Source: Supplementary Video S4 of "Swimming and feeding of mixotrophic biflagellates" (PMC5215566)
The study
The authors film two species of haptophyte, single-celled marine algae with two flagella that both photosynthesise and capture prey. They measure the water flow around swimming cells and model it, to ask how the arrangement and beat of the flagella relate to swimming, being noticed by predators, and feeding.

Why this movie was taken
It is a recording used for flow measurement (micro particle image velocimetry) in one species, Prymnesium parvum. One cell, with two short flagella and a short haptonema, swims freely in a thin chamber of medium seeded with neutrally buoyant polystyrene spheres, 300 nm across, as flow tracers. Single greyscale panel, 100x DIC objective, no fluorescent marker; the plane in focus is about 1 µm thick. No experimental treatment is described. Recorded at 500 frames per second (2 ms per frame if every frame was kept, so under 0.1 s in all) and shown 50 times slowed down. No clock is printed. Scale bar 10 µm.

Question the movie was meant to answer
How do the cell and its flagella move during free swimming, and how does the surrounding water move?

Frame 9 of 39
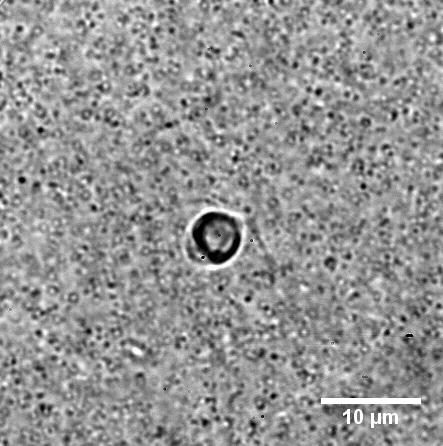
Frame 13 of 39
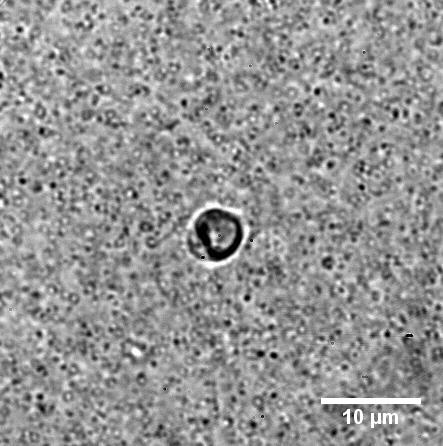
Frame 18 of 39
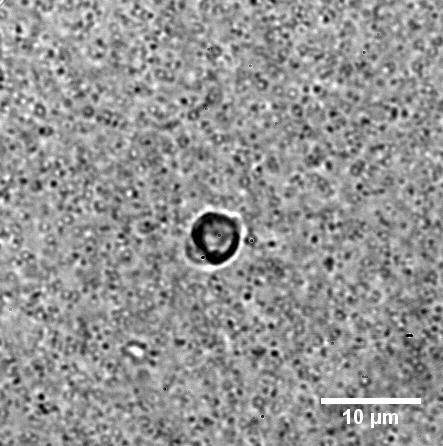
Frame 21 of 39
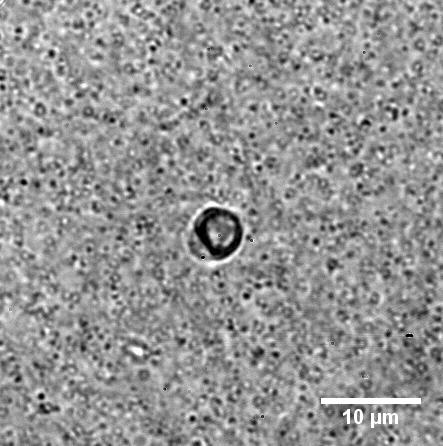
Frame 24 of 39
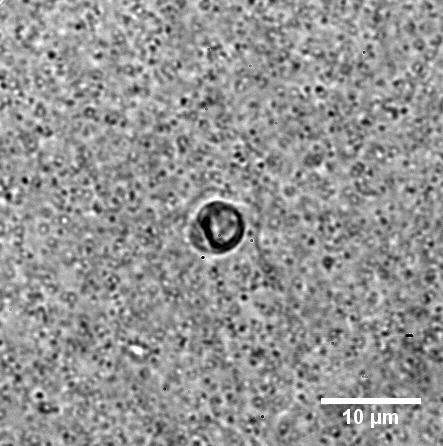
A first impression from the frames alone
The probable flagellum enters focus later in each successive beat. Seen: the filament on this flank is faint in frames 8-10, clearer in about 23-25, and darkest in 37-39. The body reverses about every 12 frames, so a fixed sampling plane should show the filament at the same phase each time. Instead it appears near mid-drive in the first beat, late in the drive in the second, and at the end of the drive into recovery in the third, about 2-3 frames later per beat. Over the same period the dark body rim thins. Inference: slow rolling, tilting or a depth change moves the thin focal plane through different parts of a repeated beat. The movie may therefore hold a partial optical section of a three-dimensional waveform rather than three repeats of one planar stroke. A real change in the beat, or chance bead alignment in one of the three beats, is also possible.

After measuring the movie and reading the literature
One flagellum appears later in three beats
In 1 of 1 filmed Prymnesium parvum cells, one flagellum becomes visible later in each of three successive beats while the other shows at the same moment each time, probably because the cell is slowly turning or tilting through a very thin plane of focus, although depth was never measured.

The decisive tests cannot be run: no depth or roll was recorded, and there are only three beats of one cell. One test I could run, matching the right-flank line between beats, came out negative. The claim is therefore narrow.

Prymnesium parvum surges and slips back once per beat. The rhythm is regular, 12.25 frames, and the net speed is 28 um/s, close to the published 25 ms and 30 um/s. Against this clock, the dark line on the right flank is best seen about 2.7 frames before the drive ends, then 1.2 before, then 1.6 after. The order is rising in 3 of 3 beats, but the timing is read by eye, beats 1 and 2 overlap, and three random times would rise one time in six. The line clearly exceeds bead noise only in frame 38 (0 of 153 fields higher); frames 9, 10 and 23 lie at p 0.05-0.09. In each beat it comes and goes within a few frames at fixed pixels, which favours a moving filament over beads.

The other flagellum gives a useful comparison. Its front arc appears at the same phase in all three beats, frames 8, 21 and 33, though template support is good between beats 1 and 2 and weaker for beat 3. So the whole beat has not slipped in time; the change is on one side. That fits slow roll or tilt better than a simple depth change, but it also fits a real change in one flagellum.

The body's rim thins from 7.3 to 3.9 px while bead contrast stays constant, so the cell's view or depth changes. Most of that comes after frame 23, so it does not account well for the first step. In bead-free film S2 of the same species, one flagellum's bend swings from 95 grey levels below background to 71 above and back to 78 below in about one cycle. This is what a filament leaving and re-entering focus would do. S2 is one cell and one cycle, and cannot show drift.

The paper averages three beats of this experiment and draws planar flagella; I found no mention of roll or depth drift. Non-planar beating with slow roll is established in Chlamydomonas, so this is at most a new example of a known kind. Multi-plane recording over many beats would settle it.

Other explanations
1) Real change in this one flagellum's stroke, about 16%. For: only the right flank shifts; the line is shorter and lower in beat 3. Against: the body's velocity cycle keeps its period and similar form, and a lower position is expected at a later phase. 2) Bead confusion or poor contrast producing a chance order, about 20%. For: 2 of 3 beats are near the bead-noise limit (p 0.05-0.09), cross-beat matching failed, and three random times rise in order 1 time in 6. Against: the line comes and goes within 2-4 frames in each beat on the same flank, and frame 38 exceeds 153 of 153 bead fields. 3) Dropped frames, display scaling or lamp change, about 2%. Against: period and speed match the paper, bead contrast is constant.

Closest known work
Nearest: PMC7617974 (opened, passages). Chlamydomonas, another biflagellate, has a persistent non-planar beat (tilt about 17 degrees, 6 cells, about 1000 beats each) and rolls at 1-2 Hz. Same: a 3D beat with slow body rotation. Different: tilt was measured there; here only focus timing. Left as new: a hint, in 1 Prymnesium cell, that one flagellum's in-focus phase drifts between beats. PMC5215566 (opened): the source, planar treatment. PMC6398456 (opened, passages): haptonema coiling; no roll. PMC6737910 (abstract only): multifocal imaging of 3D beats. Six searches showed no open paper measuring roll or 3D beat in Prymnesium.

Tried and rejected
Centroid tracking was confused by beads; replaced by template matching. The first line filter returned nothing. The angle-restricted filter cannot serve as a visibility curve because halo and fixed specks trigger it. Cross-beat matching of the right flank was negative. A check failed on a file error and was rerun as 38. The line filter on the left flank was unreliable; the later phase-aligned view did show the front-left arc. Not runnable here: depth or roll measurement, more beats of this cell, and drift in S2 (one cycle).

